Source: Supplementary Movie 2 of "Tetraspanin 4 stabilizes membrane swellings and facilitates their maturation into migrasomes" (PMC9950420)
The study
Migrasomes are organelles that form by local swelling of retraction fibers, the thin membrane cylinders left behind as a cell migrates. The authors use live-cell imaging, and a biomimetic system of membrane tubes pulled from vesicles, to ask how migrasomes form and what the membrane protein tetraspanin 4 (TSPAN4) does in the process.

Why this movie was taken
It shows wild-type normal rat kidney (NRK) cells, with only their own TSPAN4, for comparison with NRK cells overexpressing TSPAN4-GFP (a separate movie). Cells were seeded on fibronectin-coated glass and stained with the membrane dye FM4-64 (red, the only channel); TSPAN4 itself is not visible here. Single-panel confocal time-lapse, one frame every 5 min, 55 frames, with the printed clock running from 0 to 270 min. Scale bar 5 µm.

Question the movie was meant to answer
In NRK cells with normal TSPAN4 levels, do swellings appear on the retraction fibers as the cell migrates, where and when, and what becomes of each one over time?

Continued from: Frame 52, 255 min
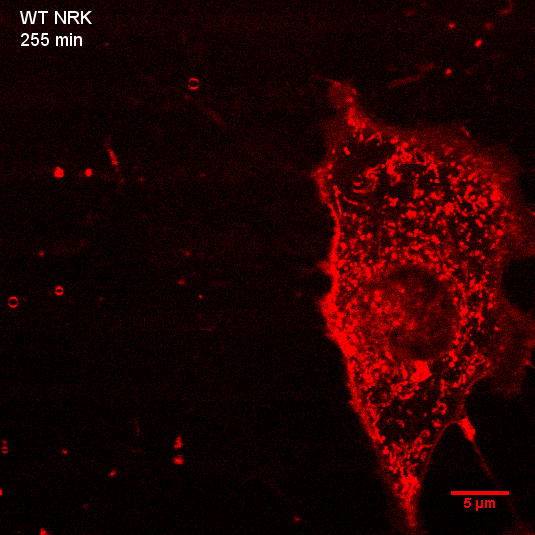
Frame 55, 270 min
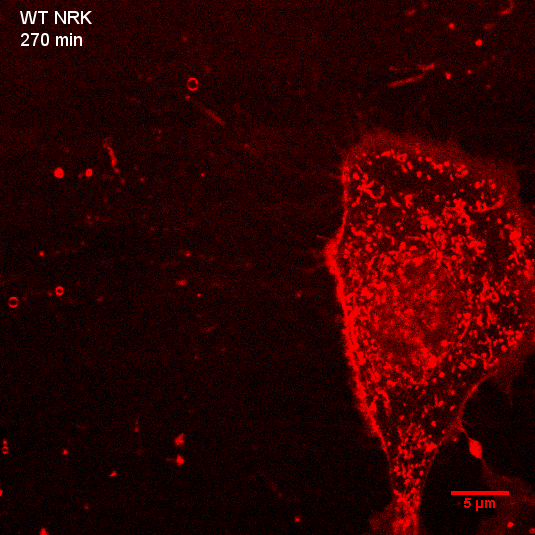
The cell is completing its move away from its old fibers: the process at its upper corner is reeled in by about 4 to 5 µm, mostly by 265 min, and merges into a rounded lamella, leaving fine fibers on the vacated glass. The flank lamella fills its notch by 260 and endosomes then spread into it, while the rear margin slips back 1 to 2 µm, consistent with Rac-driven protrusion opposite actomyosin contraction. The intercellular tether did not simply break: its bulge moves about 2 µm away from the cell as the neighbour's lamella approaches, still apparently linked to both.

The ring on the old tail's fibers reaches about 1.2 µm while the lower rings hold their size, so it is still growing 40 min after its lumen appeared. The outer lower ring has stayed hollow for about 220 min and the inner for about 180; the filled upper pair remains bright, compact and in place. Fiber pieces and spots reappear as focus nears the glass.

Endogenous TSPAN4 levels therefore appear compatible with a few long-lived, delayed swellings on distal fibers, although this movie cannot test TSPAN4's role. Most fibers show none, one early ring was lost with its fiber, and the upper pair may have become leaky, though rupture is not established.

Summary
The NRK cell moves by competing protrusions, probably Rac-driven, and actomyosin contraction. Plasma membrane held by adhesions is drawn into retraction fibers as its edges withdraw. By 85 min, the rear had drawn long fibers while two lobes stretched the cell. The upper lobe collapsed by 120, respread by 150, became a tail by 170 and recoiled by 210, while lamellae spread sideways. The cell then moved off its old fibers, ending compact at 270.

Lasting swellings appeared on older, distal fibers. One ring rode an early fiber from 10 to 30 min and was then lost. Four lasting rings followed: the outer lower grew from a fixed spot at 40 to a ring at 50, the inner lower opened by 90, and the upper pair by 95 and 110. A fifth appeared where the tail tip had stood until about 195: a spot at 210, a ring by 230 and about 1.2 µm wide by 270. The rings stayed in place as fibers came and went with focus. In other work, tetraspanins stabilise such bulges, which otherwise shrink back into the fiber [PMC7617726]; FM4-64 cannot show this here.

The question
Yes: a few swellings appear, mostly well behind the cell, about 30 min to over an hour after it leaves (compare 35, 60, 110, 230). They begin as fixed spots, open within 5 to 15 min and reach roughly 0.7 to 1.2 µm. Their fates differ. The early ring is dragged toward the cell and lost (30, 35). A tiny swelling beside the inner lower ring loses its lumen by 150. The lower pair stays hollow for about 220 and 180 min. The upper pair fills between about 220 and 230 and roughly doubles its signal without drifting or dispersing. The tail ring is still growing at 270. All five late rings remain; in other work, NRK migrasomes last about 200 to 400 min [PMC9023195]. I establish no rupture.

The movie answers much of the question. Location, timing and persistence are fairly clear, but focus and brightness changes blur exact sizes and attachment. TSPAN4's role is untested.

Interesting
1. The upper pair changes from hollow to filled and brightens about twofold while the lower pair, in the same frames, stays hollow and barely changes (170 versus 270). This makes a different optical section an unlikely sole cause. Dye entering a leaky migrasome and staining internal vesicles, or collapse, could explain it. The change is clear; its cause is uncertain. Z-stacks with a luminal protein and annexin V would separate these possibilities.

2. Many fibers become rows of small spots that stay compact for an hour or more, while few sites become rings (170, 210). In other work, string-of-beads retractosomes form along broken-off fibers and, unlike migrasomes, do not need cholesterol [PMC11473597]. The spots may be these, with a limiting component selecting migrasome sites. Confidence is moderate, because small lumens may be unresolved. Endogenously tagged TSPAN4, super-resolution imaging and adhesion markers could test it.

3. Late on, a thin tether links the cell to its neighbour, and its bulge shifts about 2 µm (270). It could be a stretched contact remnant or a membrane bridge carrying cargo. Confidence in either is low, as ownership and continuity are unresolved. Differently labelled cells, cytosolic dye photobleaching and actin or tubulin markers would help.

